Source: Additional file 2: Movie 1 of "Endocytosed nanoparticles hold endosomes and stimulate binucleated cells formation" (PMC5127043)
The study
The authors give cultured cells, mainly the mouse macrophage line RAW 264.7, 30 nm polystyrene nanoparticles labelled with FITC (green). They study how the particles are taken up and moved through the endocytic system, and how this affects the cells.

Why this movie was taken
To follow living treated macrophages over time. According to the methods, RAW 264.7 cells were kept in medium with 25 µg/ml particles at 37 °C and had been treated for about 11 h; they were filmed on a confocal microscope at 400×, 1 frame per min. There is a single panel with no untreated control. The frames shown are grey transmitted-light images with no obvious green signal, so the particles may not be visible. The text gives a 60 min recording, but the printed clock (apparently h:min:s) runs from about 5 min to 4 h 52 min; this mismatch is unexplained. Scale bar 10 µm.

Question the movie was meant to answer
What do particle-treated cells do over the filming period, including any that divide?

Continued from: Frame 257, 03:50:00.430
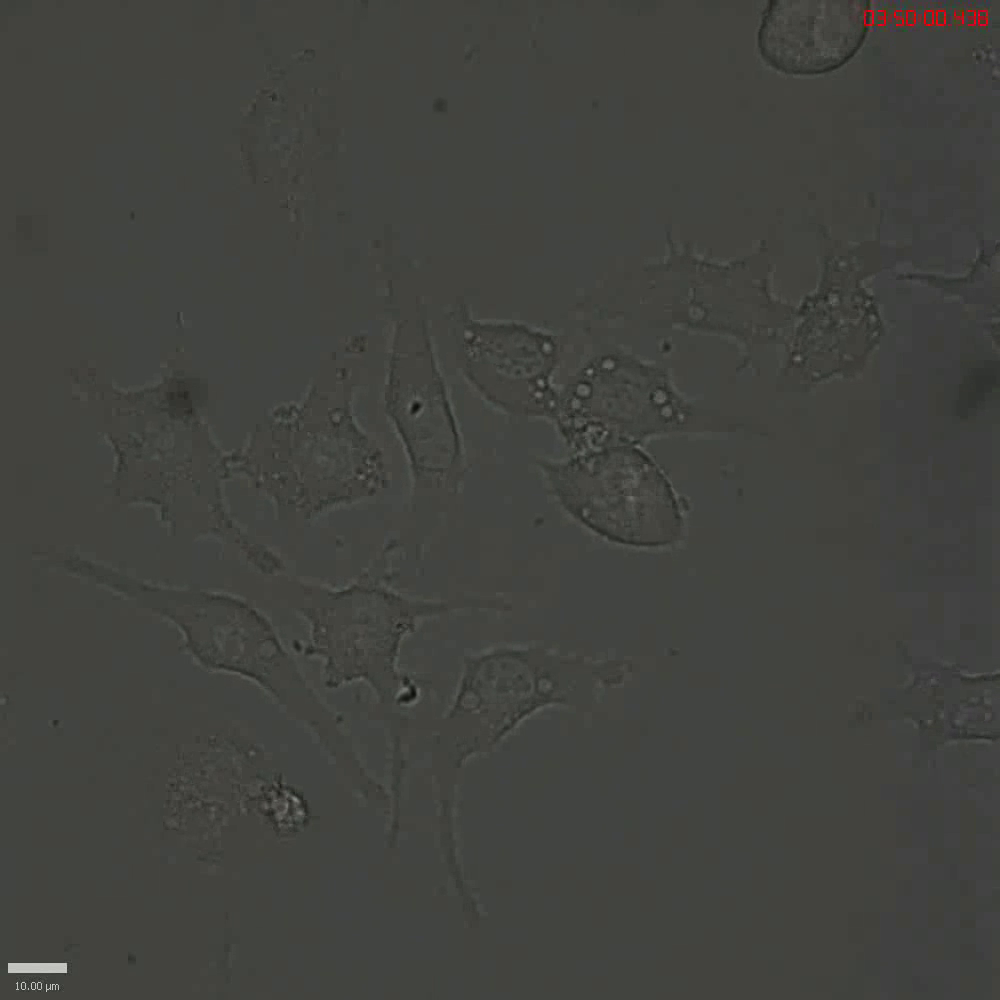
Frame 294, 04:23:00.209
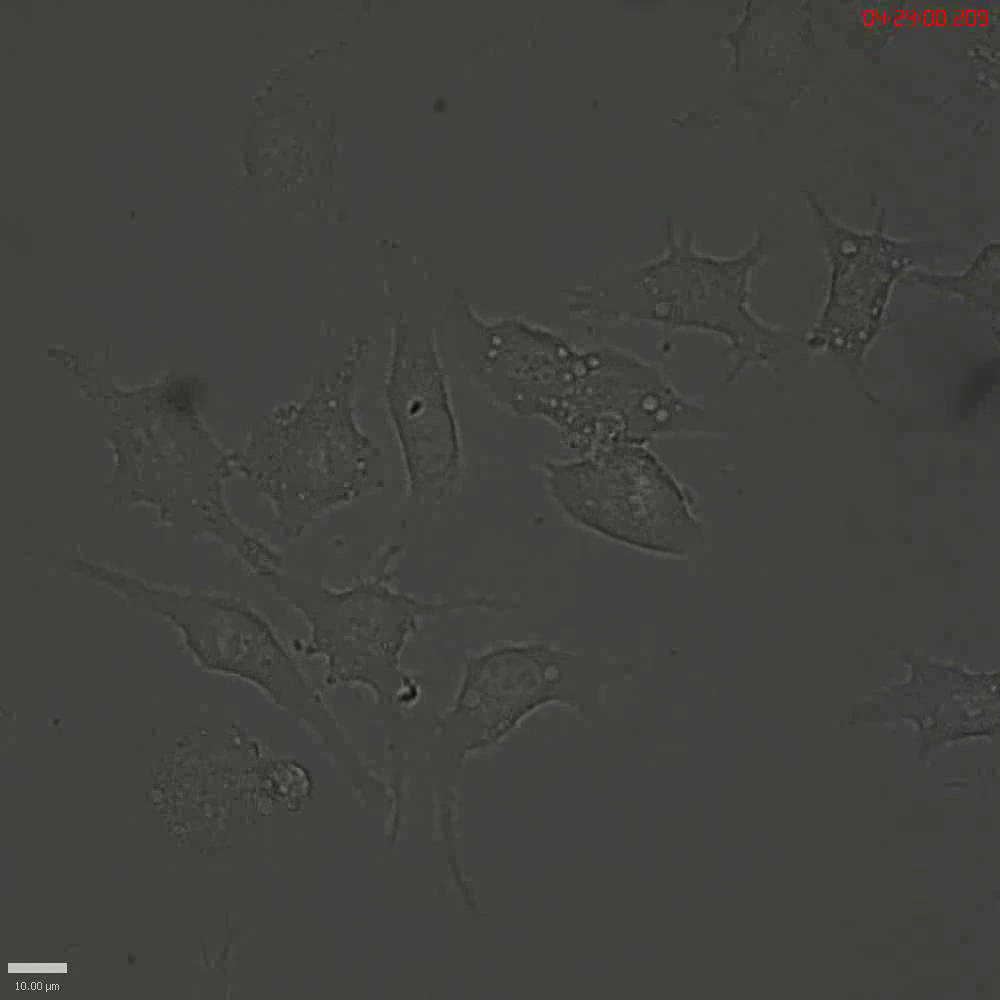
The first dividing macrophage's daughters now appear to be rejoining. They stay distinct for most of the interval, then within roughly the last several minutes their cleft gives way to one continuous upper margin, and vesicles from both sides gather where it had been. Each side keeps a mottled zone with dark spots, probably its nucleus. If cytoplasm never fully separated, a persistent bridge could have widened as cortical tension fell, producing a binucleate cell. Tightly overlapping daughters could look the same, but my earlier argument against re-fusion no longer holds.

The vesicle-rich macrophage's probable daughters instead pull apart. The vesicle-laden one changes from a rounded body to a spiky column, the gap between them widens, and only a thin, knobbed link remains, perhaps an intercellular bridge. Its vesicle excess persists.

The upper-edge cell divides, which settles its long rounding as mitosis. It is still one smooth oval about 40 minutes after rounding, is split by a dark cleft when next seen three minutes later, and within about six more minutes forms two bodies with a clear gap. Both flatten quickly, though one lies partly outside the view and abscission cannot be judged. The cell below the first daughters regains a pointed end, making imminent mitosis less likely.

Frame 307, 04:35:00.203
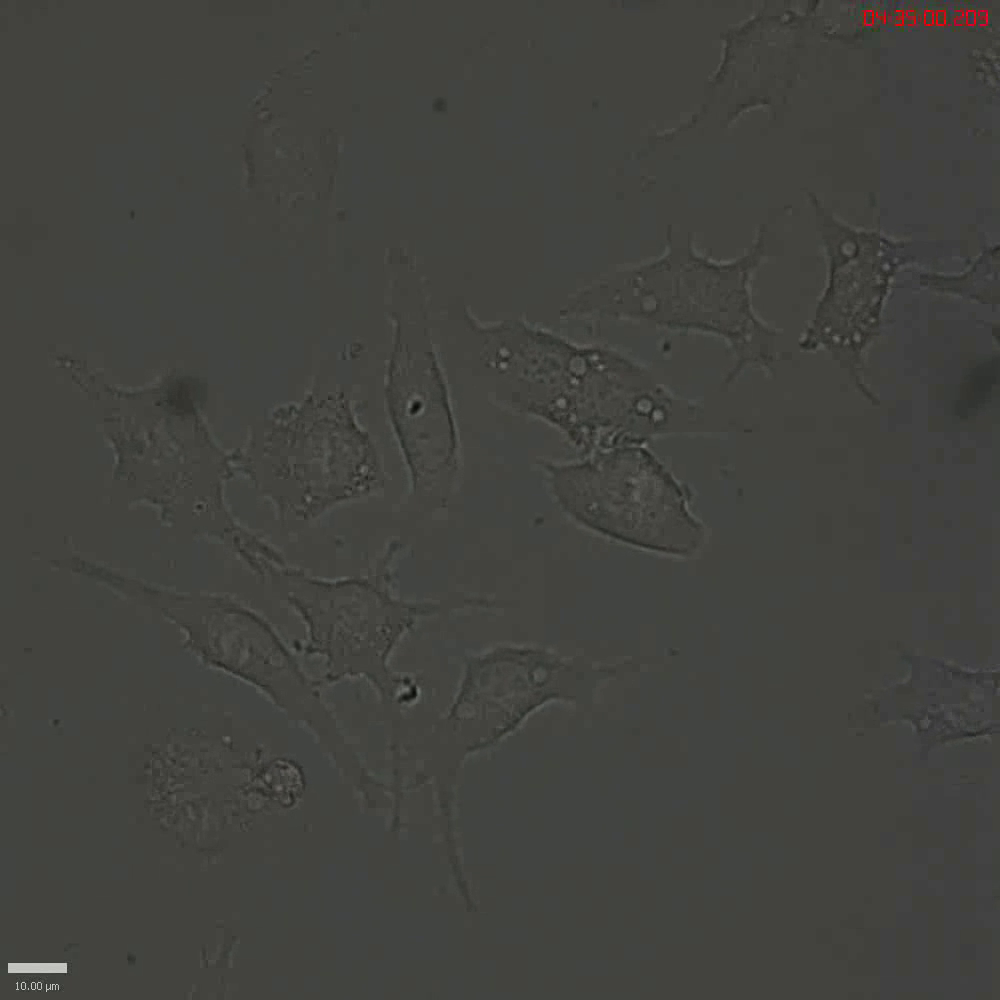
The first dividing macrophage's daughters now merge vesicles as well as outlines, which makes true rejoining the likelier reading. About five minutes in, a vesicle roughly 1.4 µm wide from the smoother daughter's side runs into a larger one from the pointed daughter's side. Within two minutes it is gone, and the larger has widened from about 2.6 to 3 µm. Endolysosome fusion needs both vesicles in one cytoplasm, so the daughters have probably become continuous here, although stacked vesicles could mimic it. The upper margin stays continuous, and a mottled, spotted zone remains on each side of the vesicle group. A binucleate cell is therefore probable, but DNA is unlabelled. The bright ruffle at the border with the cell below collapses into a narrow, ragged seam.

The second pair remains apart. The vesicle-poor cell resolves its ragged far edge into a smooth, tapered process, while its sister keeps most of the vesicles. The thin link is harder to follow, but that does not prove abscission.

The upper-edge cell extends a tapered process and forms a taut, concave margin, supporting post-mitotic re-adhesion. The right-hand cell of the touching left pair gradually withdraws about 7 µm of upper process, leaving small beads beyond it, probably on retraction fibres.

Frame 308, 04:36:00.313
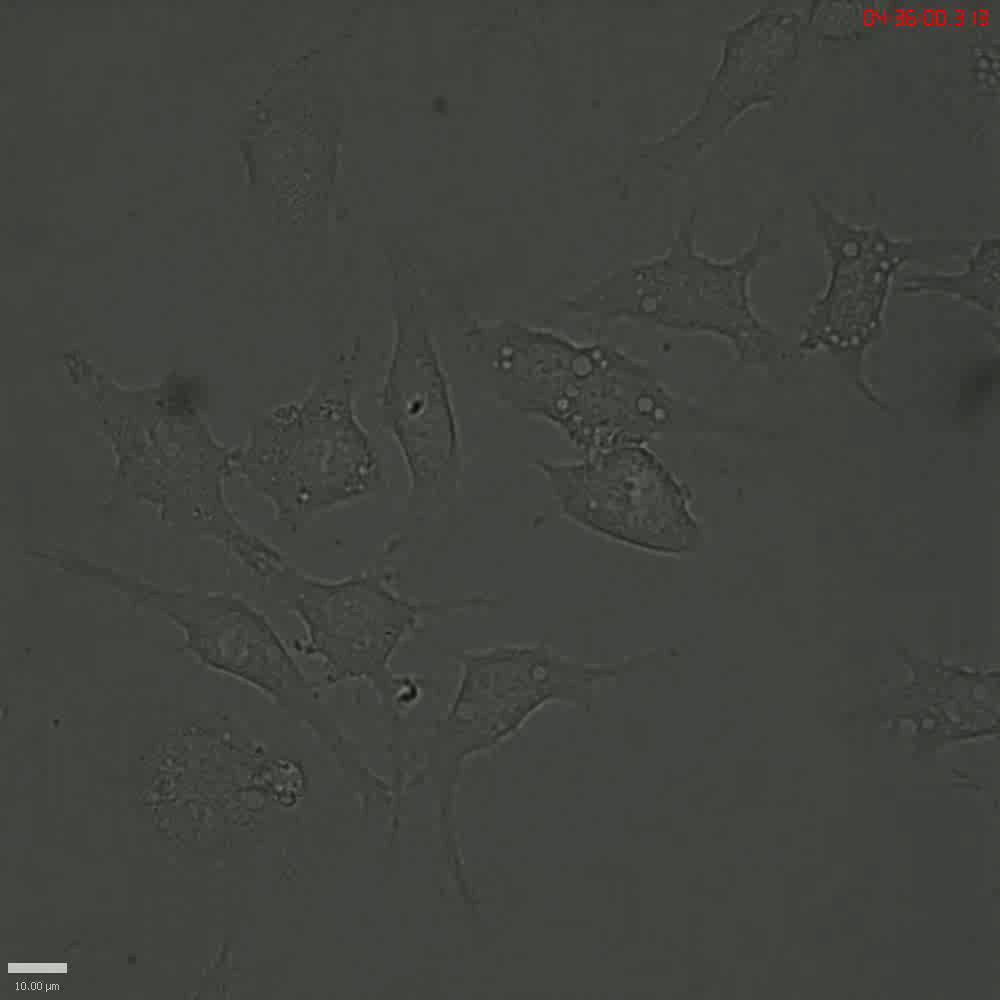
The macrophages largely hold their state over this single minute, which tells us their attachments and internal layout are stable on this timescale. The rejoined first pair keeps one shared body, and its large vesicles keep nearly the same positions, so these are persistent compartments, probably endolysosomes or macropinosomes, rather than passing ruffles.

Fine detail changes abruptly in many unrelated cells and in the empty background in this one frame, so the picture has changed rather than the cells. Small rounded profiles now seen among the folds of the seam with the cell below could be ruffles closing into macropinosomes, but they cannot be read as a new event, and no vesicle detaches inward. The same caution covers the vesicle-poor cell's fading lower spikes, the apparent filling of the upper-edge cell's concave margin, and the sharper round body beside the refractile cluster. A thin, beaded strand between the two cells of the second pair can be followed again, so its earlier faintness was not abscission. The vesicle-laden cell keeps its excess.

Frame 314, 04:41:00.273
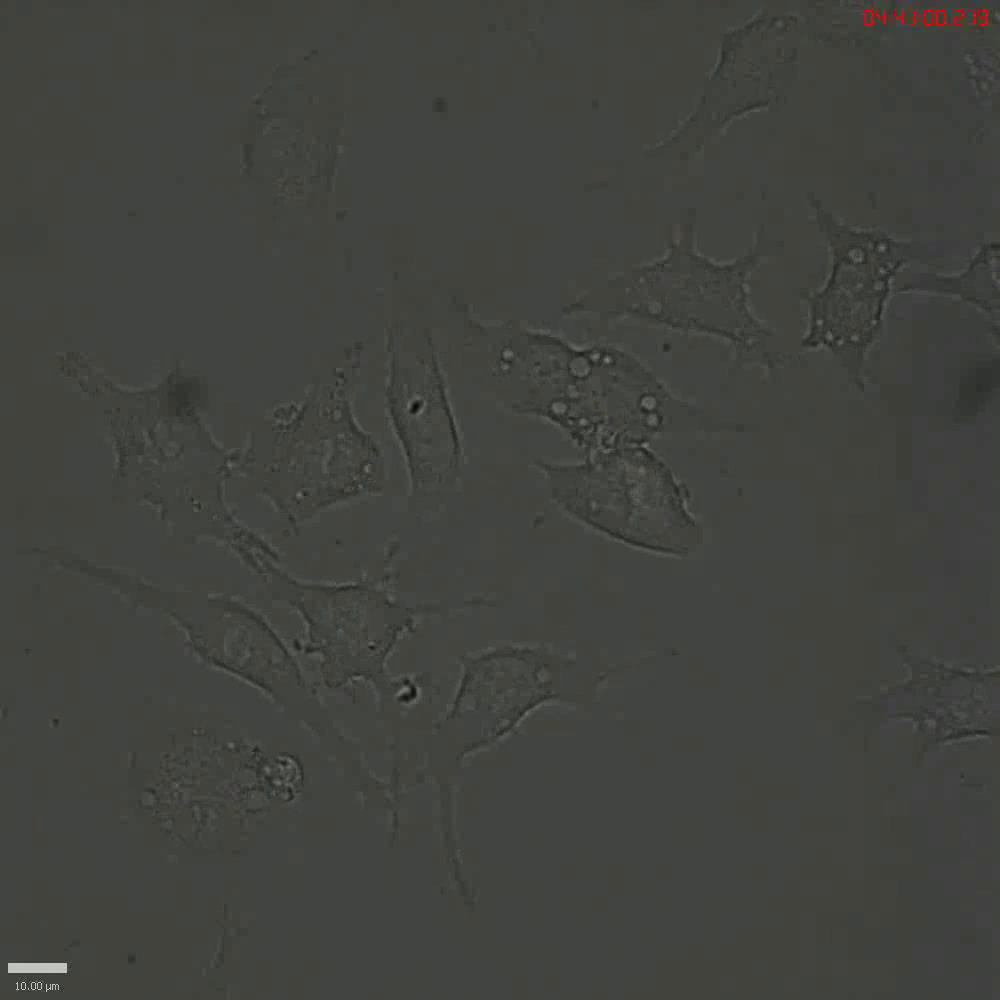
The vesicle-laden cell of the second pair shortens its rear: the outer 4-5 µm of its thin tail disappears within a single minute and is still missing at the end. Adhesion release and myosin-driven retraction would do this, though a faint process can also drop out of view. One of the fine strands toward its right-hand neighbour also fades, though the main contact remains. Its vesicle excess holds, at roughly three times as many bright vesicles as its sister at both the start and the end, so the imbalance is a stable property of the two cells on this timescale.

In the rejoined first pair, large vesicles shift by only about 1 µm, the largest stays near 3.3 µm wide, and none merge. Fusion there is therefore occasional rather than continuous, and these are long-lived endolysosomes or macropinosomes jostling locally. The folded seam with the cell below also persists, so no macropinosome closure is shown. The nucleus-like zones are harder to separate here, which leaves the binucleate reading neither stronger nor weaker. No cell newly rounds up or divides.

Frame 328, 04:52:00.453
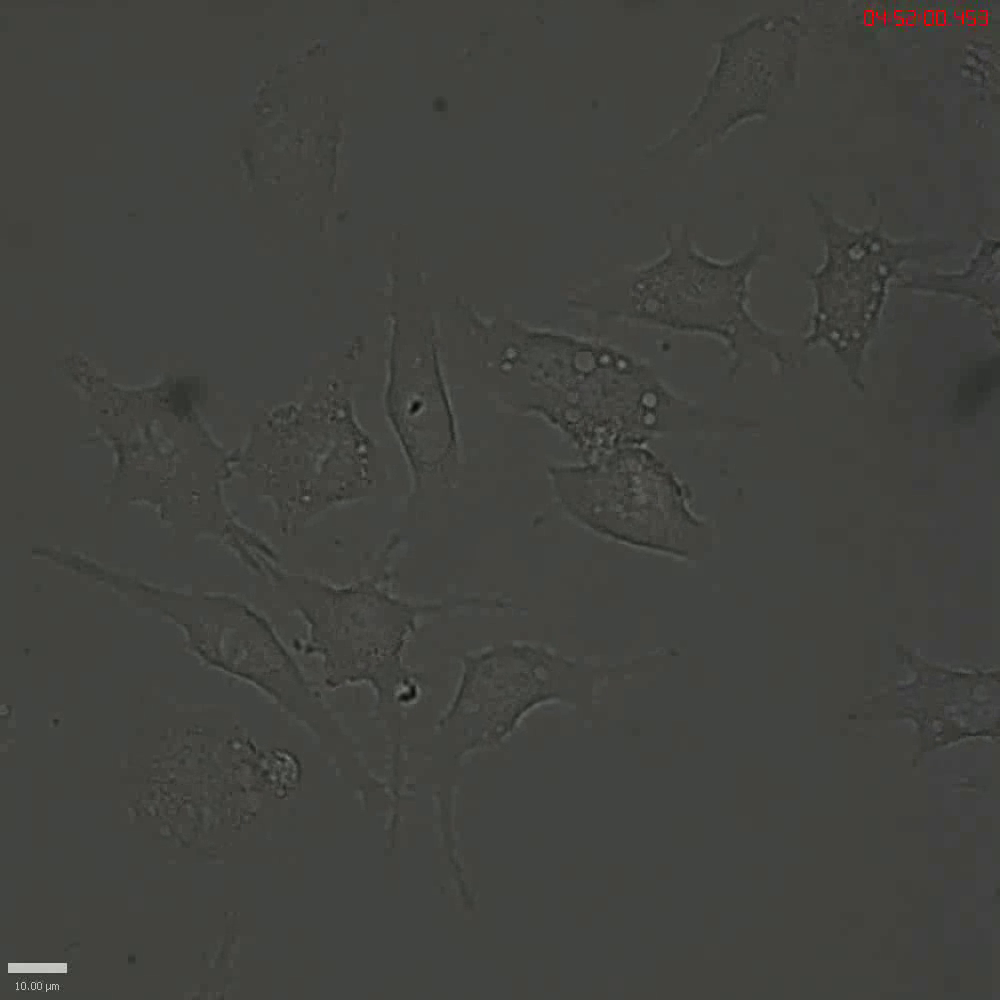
The second pair ends as two cells with no visible connection. The beaded strand between their facing processes is lost early in the interval, and the vesicle-poor cell's tips stop about 2-3 µm short of its sister. This would fit abscission, but a fainter strand could persist, so it is not proven. Small vesicles at the vesicle-poor cell's left end become steady after a few minutes. Scattered ones were visible there before, so regrouping is likelier than new formation. Its sister still carries about twice as many. The sister's tail is visible again at nearly full length, so its apparent shortening was brief or a loss of contrast.

The rejoined first pair keeps one shared outline, with a mottled, spotted zone on either side of a column of vesicles, so a binucleate cell remains probable. Its largest vesicle reaches about 3.5 µm, its right-hand vesicle pair holds position, and the lower vesicles dim without a visible merger. The slender central macrophage tapers into a narrower upper process, probably through continued actin and myosin remodelling.

No new cell rounds up. These treated macrophages can remodel and furrow, but daughter separation varies, and without an untreated control the rejoining cannot be attributed to particles.

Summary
These adherent macrophages crawl by actin-driven protrusion and myosin-driven retraction while internalised material moves through endosomes and lysosomes. Most stay attached and active throughout, repeatedly extending and withdrawing processes. By 00:37 the lower-left cell's two lobes share one outline, and by 01:56 it shows two faint nucleus-sized zones. The upper cell of the touching pair right of centre rounds up by about 01:02 and cleaves by about 01:31. Its daughters spread unevenly and stay in contact at a narrow neck (02:03, 02:34). Their cleft disappears at about 04:20-04:24, vesicles from the two sides merge at about 04:29, and one outline persists to the end (04:52).

The vesicle-rich macrophage draws in by 03:27 and probably divides between 03:32 and 03:35. Its daughters re-spread as two bodies and move apart; a thin strand joins them until about 04:40 and is no longer visible at 04:52. The upper-edge cell is rounded by 03:27 and cleaves at about 04:07 into two bodies, one partly out of view.

Furrowing can therefore run within minutes, whereas re-adhesion and daughter separation take hours. Large vesicles become prominent in several cells, partly by fusion (about 02:03 and 04:29), but their contents are unknown.

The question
The movie answers it partly. Treated macrophages mostly survive, remodel and remain attached. Two round up and furrow (cleaving by 01:31 and 04:07), and a third probably divides without fully rounding (by 03:35). Outcomes then differ: the first daughters, distinct at 02:03 and 03:50, become one body from about 04:24, with a nucleus-like zone on each side, which suggests late cytokinesis failure and a binucleate cell. The second pair remains two cells. The upper-edge daughters cannot be followed fully. Abscission is not demonstrated for any pair. DNA, midbodies and particles are not labelled or resolved, so the binucleate outcome is probable rather than proven. With so few divisions and no untreated control, the movie cannot show whether particles altered division.

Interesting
1. Late rejoining: the first daughters rejoin almost three hours after cleavage, and a vesicle from one side then fuses with one from the other, as only shared cytoplasm should allow. In fibroblasts, furrows held open at an intercellular bridge can regress after re-adhesion and leave binucleate cells [PMC6702736], and foreign bodies such as latex beads in the cleavage plane can block abscission [PMC4936369]. A persistent bridge may have widened here; cell fusion could look similar, and overlap now seems less likely. I am moderately confident in shared cytoplasm. Labelled DNA, membrane and midbody, plus photoactivated cytoplasmic GFP, would test this, with untreated controls.

2. Unequal vesicles: one cell of the second pair holds most vesicles from 03:40 onward, still about twice its sister's number at the end. Endosomes and lysosomes may be inherited asymmetrically, giving daughters different particle loads. Lysosomes are inherited unequally in human neural stem cells [PMC8836802]. Confidence is moderate, because focus matters and the sister later shows small vesicles. Tracking lysosomal dye and FITC in three dimensions through division would test it.

3. Enlarging vesicles: the first pair carries few conspicuous vesicles at 02:03 but several large, long-lived ones at 03:50 and 04:52. Fusion is seen directly there and in the long-tailed cell, yet one vesicle swells to about 2 µm (03:15) while its visible neighbours stay separate. Macropinocytosis or impaired lysosomal resolution could add to fusion. Confidence in cause is low. LAMP1 and pH reporters, a fluid-phase dextran pulse, and dividing versus non-dividing controls would separate these.

